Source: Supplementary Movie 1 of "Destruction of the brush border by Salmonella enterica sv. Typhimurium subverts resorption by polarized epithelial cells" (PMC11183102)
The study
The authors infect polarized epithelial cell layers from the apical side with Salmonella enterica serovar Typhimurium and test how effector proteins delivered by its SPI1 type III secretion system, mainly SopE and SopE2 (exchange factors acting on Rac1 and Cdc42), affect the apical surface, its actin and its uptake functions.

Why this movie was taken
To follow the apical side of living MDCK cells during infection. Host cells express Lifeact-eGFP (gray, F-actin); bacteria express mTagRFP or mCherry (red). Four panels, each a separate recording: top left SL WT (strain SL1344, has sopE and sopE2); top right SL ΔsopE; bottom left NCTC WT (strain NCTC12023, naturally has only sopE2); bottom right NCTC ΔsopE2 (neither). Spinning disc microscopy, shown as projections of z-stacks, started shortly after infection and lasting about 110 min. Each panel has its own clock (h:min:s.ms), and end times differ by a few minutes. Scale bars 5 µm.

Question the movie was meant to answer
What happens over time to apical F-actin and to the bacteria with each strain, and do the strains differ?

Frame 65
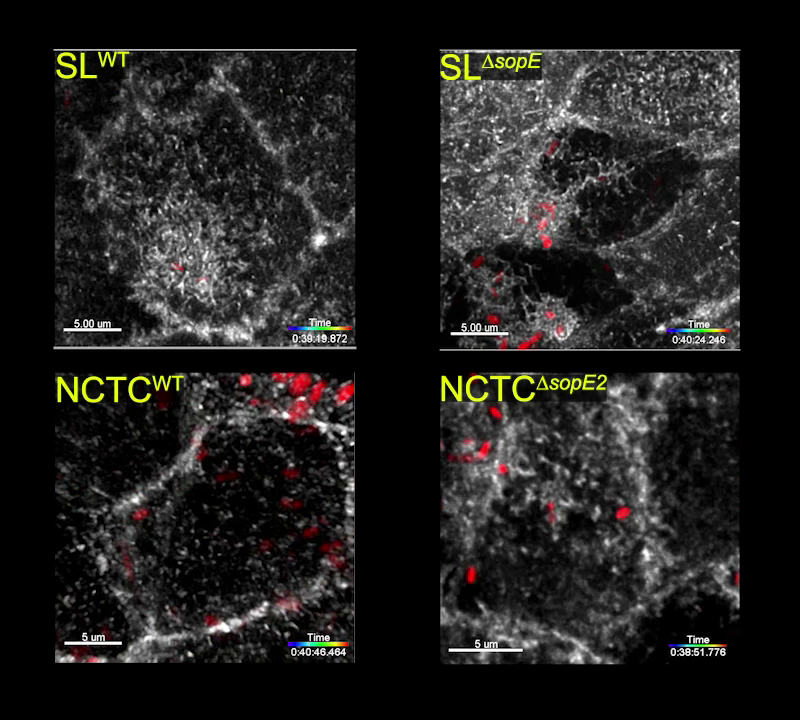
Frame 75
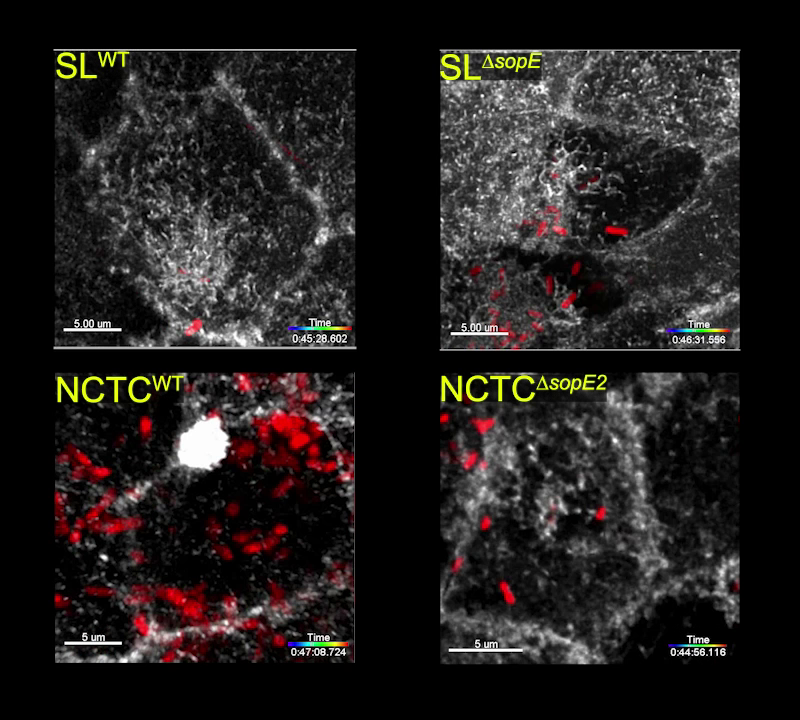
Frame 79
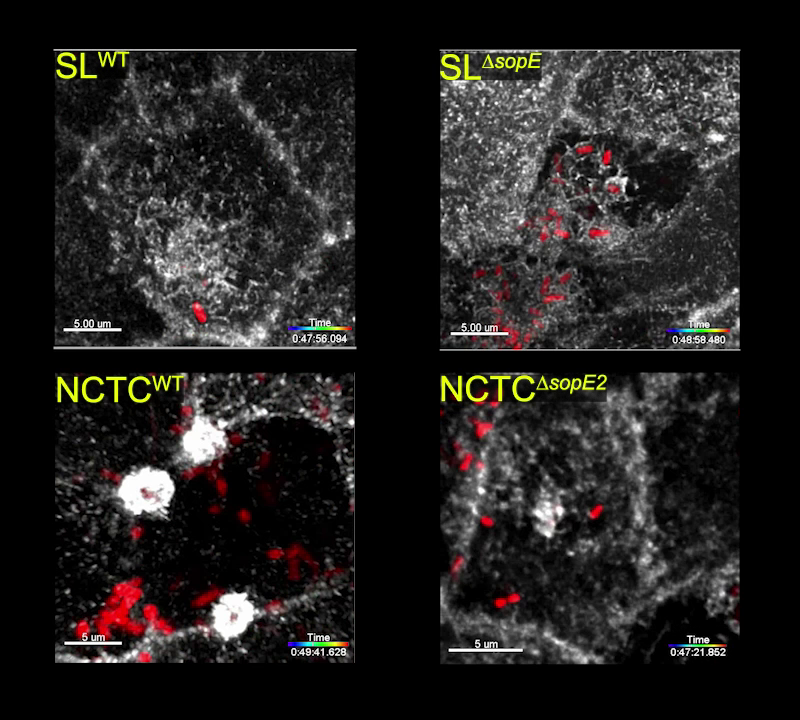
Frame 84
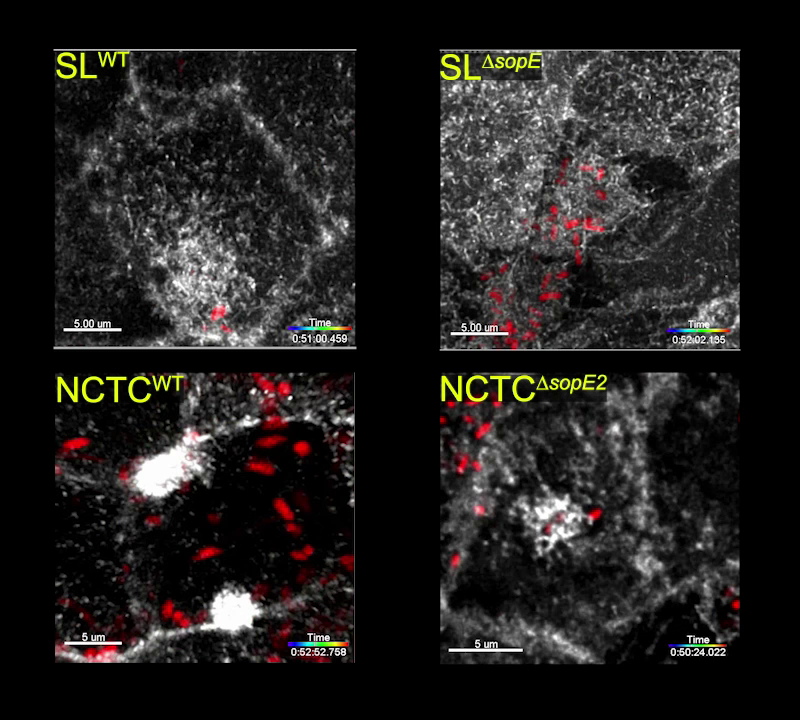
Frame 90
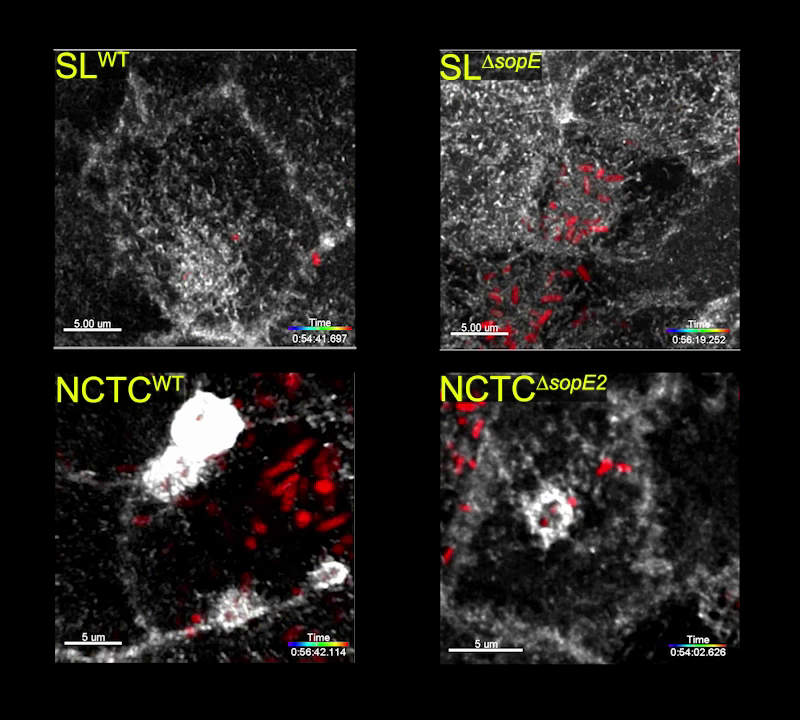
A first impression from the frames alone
Bacteria accumulate on two cells and stop sharply at the borders with bright neighbours. Seen: from about frame 64 bacteria multiply in number on the two dim cells, while the larger bright cell beside them carries very few to the end. The edge of the crowd follows the cell border. Known: ruffles can stop near-surface swimmers and promote cooperative entry. Inference: early ruffling may make a cell a lasting trap, or those cells may already be more permissive. High Lifeact expression could also stiffen or protect the cortex, which would be a reporter artefact that matters for the whole assay.

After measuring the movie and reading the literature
Salmonella crowd onto cells already being invaded
In one recording of Salmonella lacking sopE, bacteria piled up on two of five cells, mostly where those cells had already ruffled, while one large neighbour stayed almost free; the source paper already reports this as cooperative invasion, and no link to dim Lifeact is established.

What cannot be tested here comes first: why the crowd stops at a border, which bacteria are inside, and whether Lifeact level matters. There is one field with five cells, no inside/outside stain, and the second movie does not show its bacteria.

What is seen: on two of five cells, both dim, stationary Salmonella signal rises from under 0.5% to 18% and 29% of cell area. The large bright neighbour stays near 0.1%. Across their shared border, late coverage is 0-3% on the bright side and 16-28% about a micrometre or more inside the dim cell. Bright actin does not hide a crowd: 55-100% of real bacterial patches pasted onto the bright cell were recovered.

The description needs narrowing. The crowd covers under half of each dim cell and stops well inside one of them on one side. It grows after ruffles at frames 42-55, though a little red was present before. Bacteria lie on the earlier ruffle footprint more often than random points in the same cell: 63-70% against 41-44% in one cell, 81-92% against 62-64% in the other. One cell's early eight-fold rise took about seven minutes, too fast for division.

Cooperative invasion is the simplest reading: a starter bacterium remodels a patch and others enter there. It is not a rule. A crowd followed a ruffle in two of four ruffling cells; a third gained little and the fourth nothing in 40 frames. The SL WT cell also ruffled early and stayed almost empty. 'Lasting trap' is therefore not shown.

A weak lead remains. Before the ruffles, none of 29 assigned arrivals fell on the large bright cell, against about four expected by area, at every threshold tried. But that cell was singled out after the fact, arrivals are not independent, cell height and display could hide swimmers, and another bright cell was near expectation at the standard threshold. Protection by the reporter is not needed, since fixed cells without Lifeact show the same patchiness, and a dose study found slightly lower stiffness at very high Lifeact.

The source paper already has this: Fig 3 shows these cells, the results describe further bacteria invading the same cell, and the discussion credits a starter bacterium. Focus on a subset of cells through near-surface swimming was published in 2012. Score low.

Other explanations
(a) Pre-existing difference between cells, in permissiveness, bacterial traffic or height (about 40% as a contributor, compatible with the main explanation). For: arrivals in frames 1-41 were A 10, B 15, L 0, E 3, C 1, against 8.6, 7.5, 4.3, 3.8 and 4.9 expected by area (29 assigned, 9 unassigned); chance of zero on L if uniform and independent about 0.01. L stays at 0 at all four thresholds. Against: A is near expectation; E (bright) is near expectation at the standard threshold and C (intermediate) is low, so the order is not that of Lifeact; arrivals are clustered and one bacterium may count twice; L was chosen after seeing it was empty; maximum display would hide 45% of patches; swimmers over a taller cell may lie outside the stack.
(b) High Lifeact protects the cortex (about 7%). For: the two emptiest cells are bright, and high Lifeact alters actin (PMC6397297). Against: that study found mildly lower stiffness at very high expression; bright neighbours can ruffle; patchiness occurs without Lifeact. Five cells, so no test is possible.
(c) Display masking of the crowd: rejected; possible for faint swimmers.
(d) Division: rejected for the early rise, since A rose about eight-fold in 12 frames, roughly 7 min; not excluded for later growth in B.

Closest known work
PMC11183102 (source, opened): same panel, same accumulation, same cooperative explanation. Left over: border profile, footprint measure, early-arrival counts.
PMC3406100 (opened at passages), nearest independent paper: invasion is focused on a subset of cells and several bacteria enter via one ruffle, because near-surface swimmers stop at ruffles and rounded cells. Same idea; HeLa, minutes, SopE helper strain; not MDCK borders over an hour.
PMC10018140 (opened at passages): same MDCK Lifeact system, single-bacterium ruffling, futile adhesions; no load against Lifeact level in the passages read.
PMC6397297 (opened at passages): dose-dependent Lifeact effects; no infection.
Lorkowski 2014, cited by the source, was not found by search and not read.
New here: nothing established; the early-arrival imbalance is only a lead.

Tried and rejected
Display masking of a crowd: rejected. Division as the early cause: rejected. Brightness as the rule: not supported, E and C do not follow the Lifeact order for arrivals. Ruffle as sufficient trap: fails for E and SL WT. Crowd filling the dim cell: rejected, at most 43-44%. My earlier use of C as a cell that fills was overstated: its absolute gain is about 1.5 µm².

